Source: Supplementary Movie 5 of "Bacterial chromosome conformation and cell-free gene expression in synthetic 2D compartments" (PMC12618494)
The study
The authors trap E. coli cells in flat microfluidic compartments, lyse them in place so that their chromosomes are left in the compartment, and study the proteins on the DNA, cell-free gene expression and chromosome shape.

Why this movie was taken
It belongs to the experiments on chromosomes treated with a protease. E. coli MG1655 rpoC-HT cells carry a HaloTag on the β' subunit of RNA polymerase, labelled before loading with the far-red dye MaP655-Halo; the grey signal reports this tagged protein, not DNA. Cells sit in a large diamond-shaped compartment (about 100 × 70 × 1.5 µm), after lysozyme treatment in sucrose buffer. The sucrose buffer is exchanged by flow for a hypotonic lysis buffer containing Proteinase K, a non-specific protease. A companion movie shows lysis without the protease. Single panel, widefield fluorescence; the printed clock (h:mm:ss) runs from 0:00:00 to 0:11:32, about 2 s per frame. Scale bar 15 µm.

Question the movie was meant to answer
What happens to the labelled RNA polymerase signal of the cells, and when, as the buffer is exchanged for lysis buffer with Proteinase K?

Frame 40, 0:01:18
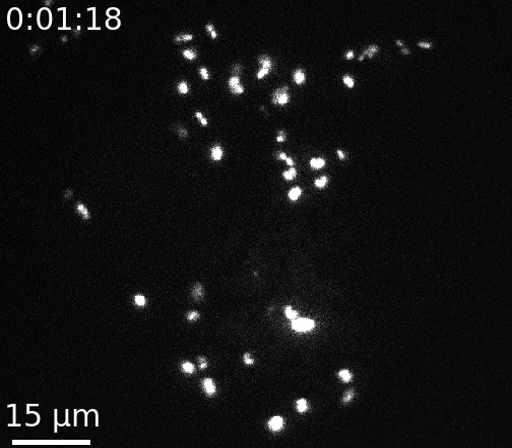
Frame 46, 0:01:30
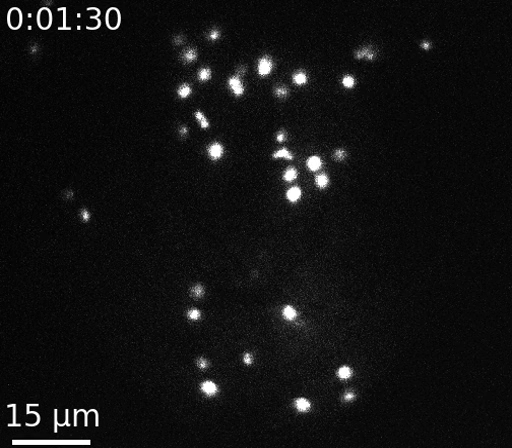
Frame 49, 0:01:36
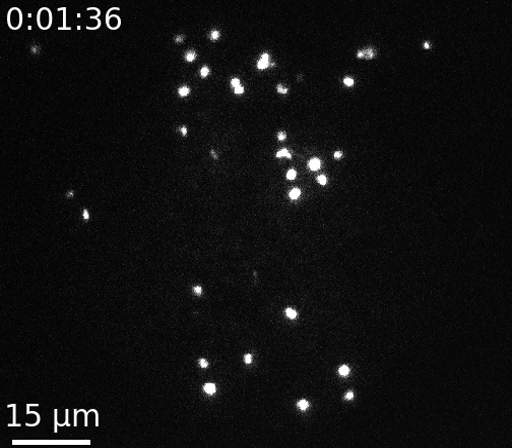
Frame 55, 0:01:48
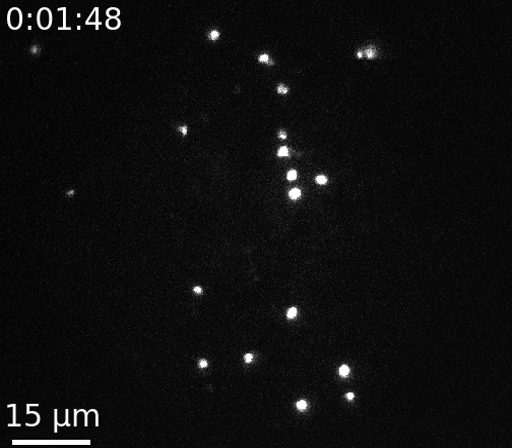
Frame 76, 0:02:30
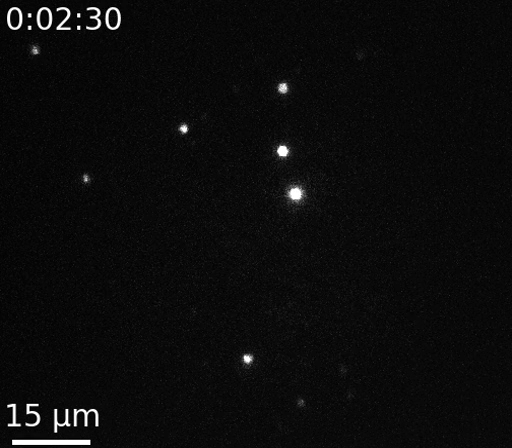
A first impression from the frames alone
Many bodies lose polymerase in one step but leave a smaller stable body offset by about a micrometre, as if one of two sealed compartments burst. Seen: several bodies drop once and then hold. The head of the comma-shaped body goes while its tail position stays filled, and the brightest cluster body is replaced by a smaller one about 1 µm away. The upper central cell is bright and broad at 1:18, dim by 1:30, and its remnant lies roughly 1 µm from the earlier bright centre. Known: late-dividing E. coli can have a closed septum separating two cytoplasms. Inference: lysis acts on septated daughters, so one daughter empties and its sister survives. If so, the unit of lysis is a cytoplasm and not a visible body, and sisters with the same history fail at different times. Overlapping unrelated cells, or one cell that leaked, recoiled and resealed, would look similar.

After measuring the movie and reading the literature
Partial polymerase loss has several different causes
In 34 of 49 sudden losses in this one movie the bacterial body lost over 84% of its polymerase signal at once; of the 15 that seemed to lose only part, six look by eye like touching neighbours bursting in turn, two could be sister cells, and one round cell left a small lasting remnant.

The sister-cell reading cannot be decided here. It needs a septum or membrane label and unclipped images, and the movie has neither.

What is seen: partial losses are real but the minority. Of 49 sudden losses, 32 left less than a tenth of the signal, two left 10-15%, and 15 left 16-59%, with no peak at one half. Bright bodies are clipped, so their fractions are upper bounds.

The 15 do not share one cause. By eye, six are touching or overlapping cells seen separately before they swelled; an automatic test confirms separate components in only four of those. In the comma-shaped body a gap precedes the loss of the head, and the tail's signal is unchanged in that frame. The upper central body probably belongs here, although its remnant is brighter than the dim lobe seen earlier. Four events are residue, faint or moving objects, and one left a tiny speck. Neighbours are therefore the largest group, not the majority.

Two bodies remain candidates for sisters. The far-left rod keeps about half its signal for 12 seconds and then loses it; the body near 184,37 loses its brighter lobe first. Against this, the far-left rod shows no resolved waist in three sampled frames. Two lobes do not show a closed septum either: 13 of 34 complete losses were two-lobed, against 9 of 15 partial ones, and a waisted rod rounded into one sphere before emptying in one step.

The brightest central body is different. A short rod became a nearly round sphere and fell to at most about 31% in one frame. The remnant lies about 1 µm away, where the unclipped rim read 46-68 before and about 110 after. It lasted nearly three minutes. Leak and resealing, or a pinched-off vesicle, would fit. Against it, the rim was somewhat uneven, one early frame scored two lobes, and a companion hidden in the clipped core is possible. It is one event.

Repetition is not established. The only other protease movie gives one possible case and several focus artefacts; Movies 2 and 4 lack protease and were viewed as stills.

The paper shows rods rounding and bursting, bright late cells, and a trace ending near 0.15; passages read discuss neither sisters nor partial bursting. The nearest paper opened, PMC13423804, scores septal lysis under osmotic shock, without reporting in those passages that one sister survives. Interest is low.

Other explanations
(a) Septated sisters, one bursting first: 2 of 15 candidates. For: far left is about 4.3 µm long, keeps about half and then loses it in one step; 184,37 has two lobes, loses the brighter, keeps 0.36 and loses that 16 s later. Against: far left has no resolved waist (one lobe in 3 of 3 frames); the two-lobed rod 204,123 (4.9 µm) and waisted rod 214,35 each empty in one step. About 35% for each candidate, 10-15% as the general cause. Abutting separate cells fit equally well.
(b) One cell leaks and reseals, or pinches off a vesicle: 1 of 15 (central). For: a short body (3.0-3.2 x 1.6-1.9 µm) becomes a near-round sphere; 8 px from its centre the unclipped ring reads 46-68 before the burst, but 114 and 109 in the remnant's direction after it, so signal moved there. Against: the ring at 7 px is uneven (76-129); at 6 px along the remnant axis the profile was 148 towards and 173 away; the lobe test gave two lobes at f35 though one at f10 and f30; a companion hidden in the clipped core and displaced by the burst remains possible. About 45%.
(c) Polymerase left on DNA. Against: protease is present, the remnant stays compact and later goes in one step; without protease the signal spreads. About 5%.
(d) Focus or clipping: real (f20, f46-48) and distorts fractions, but cannot remove one half of a body and spare neighbours. About 5%.

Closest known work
Nearest opened: PMC13423804 (passages): osmotic bursting of E. coli at single-cell level, with lysis sites scored at the septum or elsewhere. Same: osmotic rupture and a role for the division site. Different: walled cells and mutants; passages read do not report one sister surviving. Left as new: only two unproven sister candidates and one remnant-leaving sphere.
PMC12618494 (source; passages and figures opened): same experiment; no partial bursts discussed.
PMC8372035 (passages): single-cell beta-lactam lysis; no sister-by-sister loss in passages returned.
PMC11873781 (passages): on-chip lysis of B. subtilis spheroplasts; no partial burst in passages read.
PMC11292251 (abstract only): calcein leakage from single E. coli.
Established knowledge, not tested here: closed cytoplasms burst independently and ruptured membranes can reseal.

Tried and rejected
Clustering of fractions near one half: absent. Lobe count as a predictor of partial loss: 9/15 versus 13/34, too weak to use, so my earlier wording that partial losses are 'mostly' neighbours is withdrawn. Lobes as proof of a septum: rejected. Static companion outside the central core: no excess in the ring at 8 px; inside the clipped core it cannot be tested. Movie 6: candidate A came from two neighbours, B and C were focus blips; its step counts are unusable because of focus changes and spreading HU-GFP. Movies 2 and 4: stills show rounding and spreading chromosomes, no usable test.

